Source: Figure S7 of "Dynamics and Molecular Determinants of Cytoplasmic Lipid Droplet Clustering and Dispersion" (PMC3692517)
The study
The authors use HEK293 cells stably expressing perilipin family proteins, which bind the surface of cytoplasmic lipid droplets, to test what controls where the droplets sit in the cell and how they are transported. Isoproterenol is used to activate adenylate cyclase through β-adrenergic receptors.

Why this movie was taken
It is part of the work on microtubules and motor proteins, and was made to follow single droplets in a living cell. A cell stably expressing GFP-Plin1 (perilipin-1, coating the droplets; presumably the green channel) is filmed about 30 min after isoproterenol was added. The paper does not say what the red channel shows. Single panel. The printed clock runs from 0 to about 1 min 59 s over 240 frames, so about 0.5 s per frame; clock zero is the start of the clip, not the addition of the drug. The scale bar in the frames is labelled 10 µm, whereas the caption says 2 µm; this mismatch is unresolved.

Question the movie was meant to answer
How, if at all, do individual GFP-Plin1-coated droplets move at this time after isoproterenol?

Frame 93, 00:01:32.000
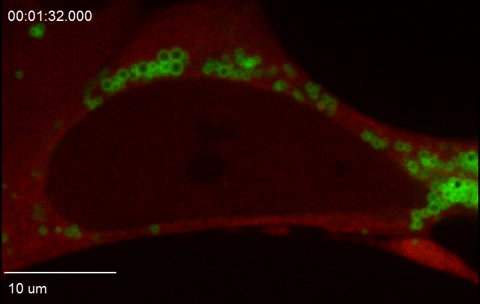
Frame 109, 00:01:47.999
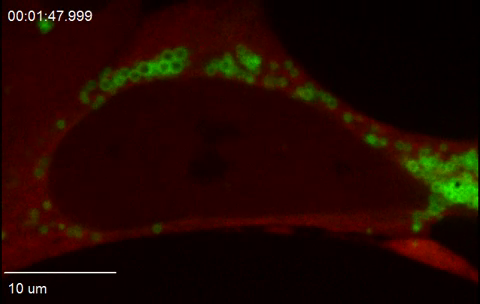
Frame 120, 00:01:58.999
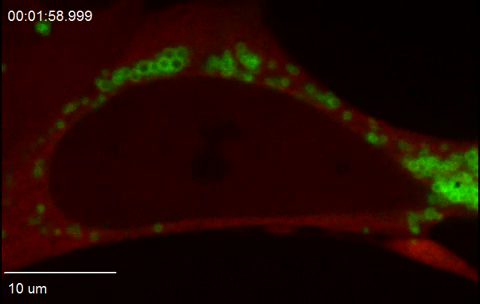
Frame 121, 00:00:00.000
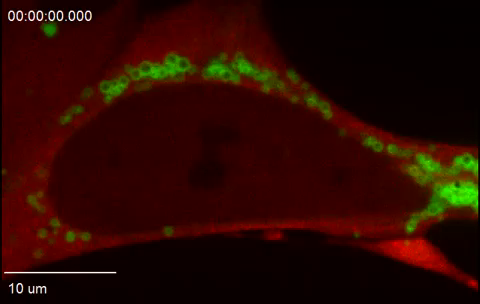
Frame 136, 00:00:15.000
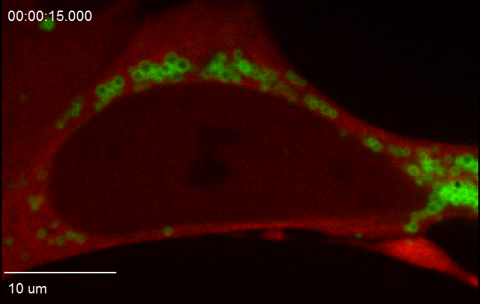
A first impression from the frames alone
One small droplet appears to shuttle both ways at about 1 µm/s, reversing twice. Frames: a faint small droplet moves about 2.2 µm (printed scale) toward the sparse pole by 108 s, turns near 110 s, covers about 4 µm toward the crowded pole by 115 s and returns about 2.6 µm by 118 s, while its neighbours barely move. Established: droplets in other cells use kinesin and dynein. Inference: opposing motors alternate on one droplet. It may swap identity with a second faint droplet that it passes.

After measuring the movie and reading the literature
A fat droplet shuttles back and forth
In one cell given a stress-hormone-like drug, one small fat droplet ran a few micrometres along a line, turned back and turned again within about 13 seconds; the authors made the film to show this behaviour and already describe it in their text.

After β-adrenergic stimulation, perilipin-1-coated droplets leave their cluster near the microtubule organising centre. Can one droplet travel both ways along a track? What cannot be tested comes first: this movie labels no microtubules or motors and there is no live inhibitor control, so the cause of the motion is inferred.

What is seen is one droplet in one cell. In the thin cytoplasm under the cell edge it runs 1.5 µm toward the sparse pole (frames 106-110, 0.3-0.4 µm/s), dwells about a second, runs 4.2 µm toward the crowded pole (111-116), and returns 2.6 µm by frame 119, the last two legs at about 0.5-1.2 µm/s. The path stays within about 0.2 µm of one line. Drift is negligible. A second droplet in the same strip also reverses twice, in frames 57-70. One isolated droplet in S9 goes out and back once; S4 is too slow to tell. The second half of the file is the same clip replayed.

The first reader feared a swap with another faint droplet. A fit made for this check argues against it: in all 15 frames the mover is smaller and weaker than the other droplet, without overlap in either measure, and two blobs fit better than one in all seven close frames. Peak finding alone separates them in only 11 of 15, and frames 103-105 remain ambiguous.

Several results cut against the original wording. The first leg is well below 1 µm/s, a brighter neighbour moves nearly 2 µm, and shuffling step signs gives as large a range in 25% of draws. The scale is likely the printed 10 µm bar, not certainly.

The best explanation, at about 75%, is opposing motors on one droplet on a microtubule track. The paper's nocodazole result and motor co-staining, in other cells, support it, although staining overlap falls after isoproterenol. An antiparallel bundle or hitch-hiking cannot be excluded. Contact with other droplets fits two of four turns and fails at frame 116, so it is not a rule.

This is the paper's own result. Its text uses this movie to say that droplets move back and forth along the same path without hesitation, implying both motors, and its model figure lists anterograde and retrograde movements. Huh-7 droplets were reported to do likewise with the same inference. What is left is a measured track, a slower first leg and a one-second dwell that mildly qualifies 'no hesitation'.

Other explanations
1. Antiparallel microtubules or a bundle, with one kind of motor changing filament: about 10%. For: 0.2 um does not resolve neighbouring filaments. Against: nothing measured. 
2. Hitch-hiking on another moving organelle: about 10%. Untestable; no other organelle is identified. 
3. Passive motion, flow or random steps: about 3%. For: shuffle test, P = 0.25 on range. Against: drift <=0.05 px, a still neighbour at 0.036 um per step, the straight shared line. 
4. Handover between droplets: about 2% for frames 106-119. For: merged single peaks at 106, 113, 114 and 119. Against: size and signal never overlap in 15 of 15 frames, and the two-blob fit wins in all 7 close frames. For 103-105 it stays open. 
The cause of each turn is a separate question. Contact with another droplet: near contact at 2 of 4 counted turns (frames 110-111, 0.79-0.96 um centre to centre; frames 66-67, against the chain). Against: 1.21 um clear at frame 116, about 1.1 um by eye at frame 63, and passes at about 0.5-0.7 um from the second faint droplet without a turn.

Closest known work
Nearest: PMC3692517 (source, opened): the same movie, behaviour and inference. Left as new: only the measured track, the slower first leg and one dwell; no new biology. 
PMC3815211 (opened): Huh-7 lipid droplets, with or without HCV core domain II, travel both ways on microtubules, switch and pause; authors conclude both motors stay bound and functional. Differs: cell, coat, no isoproterenol; its high-velocity bin is >0.18 um/s. 
PMC4976208 (opened): COS1-cell droplets, and purified droplets on microtubules, with bidirectional motor activity by optical trap. 
PMC2582182 (opened): droplet runs and reversals in Drosophila embryos and BicD. 
PMC8122965 (opened): astrocyte droplets, directed travel, mean speed about 0.03-0.04 um/s. 
PMC9527339 (opened): review of droplets and motors. 
PMC10662051 (abstract only): reversals of vesicles in vitro without regulators.

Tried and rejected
Automatic linking of transient spots in the main movie gave many false links across crowded rings; replaced by kymographs and fits. Centroids of the second shuttle at 66-67 merge with the chain and are approximate. S9 reversal search: 2 hits, 1 ambiguous. Coupling of the shuttle and the brighter droplet (both change direction near 103 and 111): not claimed, since identity at 103 is uncertain, speeds differ and it is one case. Sign-shuffle test: not significant on range. Corrected from the first version: frame 114 has one detected peak, not two; the best-explanation probability was lowered from 85% to 75%, since motors are not seen.

